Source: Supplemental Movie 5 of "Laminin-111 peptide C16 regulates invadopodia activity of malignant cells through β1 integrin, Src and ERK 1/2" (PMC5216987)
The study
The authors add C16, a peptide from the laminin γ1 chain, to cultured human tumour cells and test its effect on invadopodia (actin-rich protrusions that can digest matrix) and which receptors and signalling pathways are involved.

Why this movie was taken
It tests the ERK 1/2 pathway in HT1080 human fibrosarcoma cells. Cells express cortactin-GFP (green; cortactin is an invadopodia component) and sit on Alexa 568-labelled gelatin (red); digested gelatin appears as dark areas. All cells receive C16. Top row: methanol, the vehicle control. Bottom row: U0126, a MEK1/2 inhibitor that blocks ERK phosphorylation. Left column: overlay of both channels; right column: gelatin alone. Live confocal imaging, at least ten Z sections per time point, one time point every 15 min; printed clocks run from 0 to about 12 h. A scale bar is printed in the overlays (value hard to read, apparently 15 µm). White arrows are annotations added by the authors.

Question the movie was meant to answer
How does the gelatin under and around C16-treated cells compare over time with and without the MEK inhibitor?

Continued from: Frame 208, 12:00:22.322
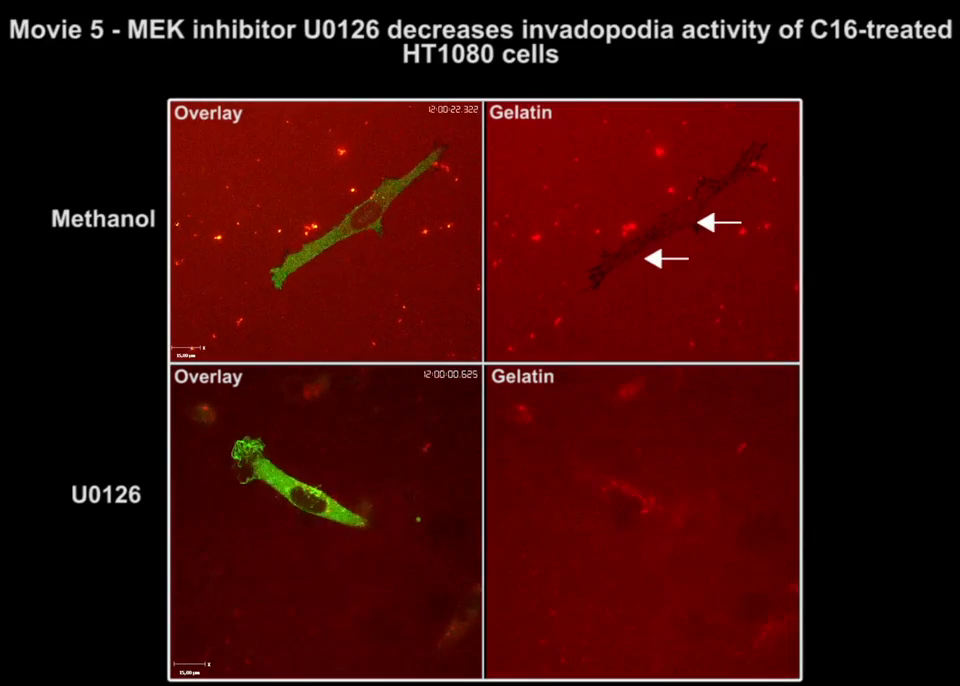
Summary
HT1080 cells digest matrix through invadopodia, where cortactin-stabilised branched actin supports protease delivery (known from other work). Lost gelatin fluorescence keeps a lasting record.

At 0 h the vehicle cell already has faint dark patches beneath its ends. The area losing more than a tenth of its signal grows from roughly 100 µm² at 30 min to 280 µm² at 3 h 30 min and 450 µm² at 5 h 30 min under a nearly constant footprint, and discrete spots stand out by 3 h 30 min. The front then advances, most clearly from 6 h 15 min, and the rear releases at 8 h 45 min. Gelatin uncovered at the rear stays dark, and so does gelatin uncovered at the front from 11 h 30 min. Both sites include matrix that was intact until the cell reached it after about 5 h 30 min, so digestion happened during the movie. The track ends near 670 µm², some of it shading, which is worth only a few per cent.

The U0126 cell stretches by about 2 h 45 min, then keeps moving cortactin-rich ruffles between its poles and flank, probably through Arp2/3. It shifts clearly toward one pole around 10 h, but no sharp holes appear. Its one soft dim spot is present at 0 h and drifts with the field. It deepens from about 6% to 13% loss, while the distant old patches deepen less, so weak added digestion cannot be excluded.

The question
Yes for these two cells, with limits. The C16-treated vehicle cell builds a long, lacy digested track. The C16-treated U0126 cell leaves only the old soft spot, despite vigorous protrusion, and gelatin it vacates keeps its signal. Compare 0 h, 5 h 30 min, 9 h 30 min and 12 h; 9 h 30 min and 12 h are strongest because uncovered gelatin remains dark. This fits MEK/ERK supporting degradation more than ruffling. ERK can phosphorylate cortactin and promote Arp2/3-driven assembly (PMC5675706), and in tongue cancer cells ERK inhibition lowered cortactin tyrosine phosphorylation but also reduced projections (PMC6196225), unlike the persistent ruffling here. However, there is one main cell per condition, the vehicle had early patches, and the U0126 gelatin looks softer in focus, so weak loss could be missed. This movie has no control peptide or phospho-ERK measurement. In the companion HT1080 movie, large new dark patches form with C16 and not with the control peptide C16SX, and in the companion CAL27 movie the U0126 cell again leaves no dark gelatin, although its vehicle cell also began over a dark patch.

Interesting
1. The vehicle's track contains lines and a loop near its former front, still visible at 12 h, rather than only isolated dots. The CAL27 vehicle cell leaves a similar ring. Digestion may concentrate at cell edges or adhesions. Moderately sure of the pattern, unsure of the cause; image Tks5, paxillin and MT1-MMP with gelatin, with and without an MMP inhibitor.

2. The U0126 cell relocates ruffles every 15-30 min, often without moving its body. MEK inhibition might weaken coupling between protrusion and adhesion, or this cell may simply behave so. Confident of the cycling, not of a drug effect; track many cells at shorter intervals with an adhesion marker and traction measurements, including washout.

3. Bright gelatin-channel specks become distinct near the U0126 cell's nucleus from about 4 h 30 min to 5 h 15 min and move with it. The signal rises while cortactin-GFP falls, and neighbours with little GFP carry specks too, so bleed-through cannot be the whole cause. They could be internalised gelatin, suggesting uptake without visible holes, or autofluorescence. Low to moderate confidence; use unlabelled-gelatin controls, a lysosome marker, endocytosis inhibitors and quenched gelatin.

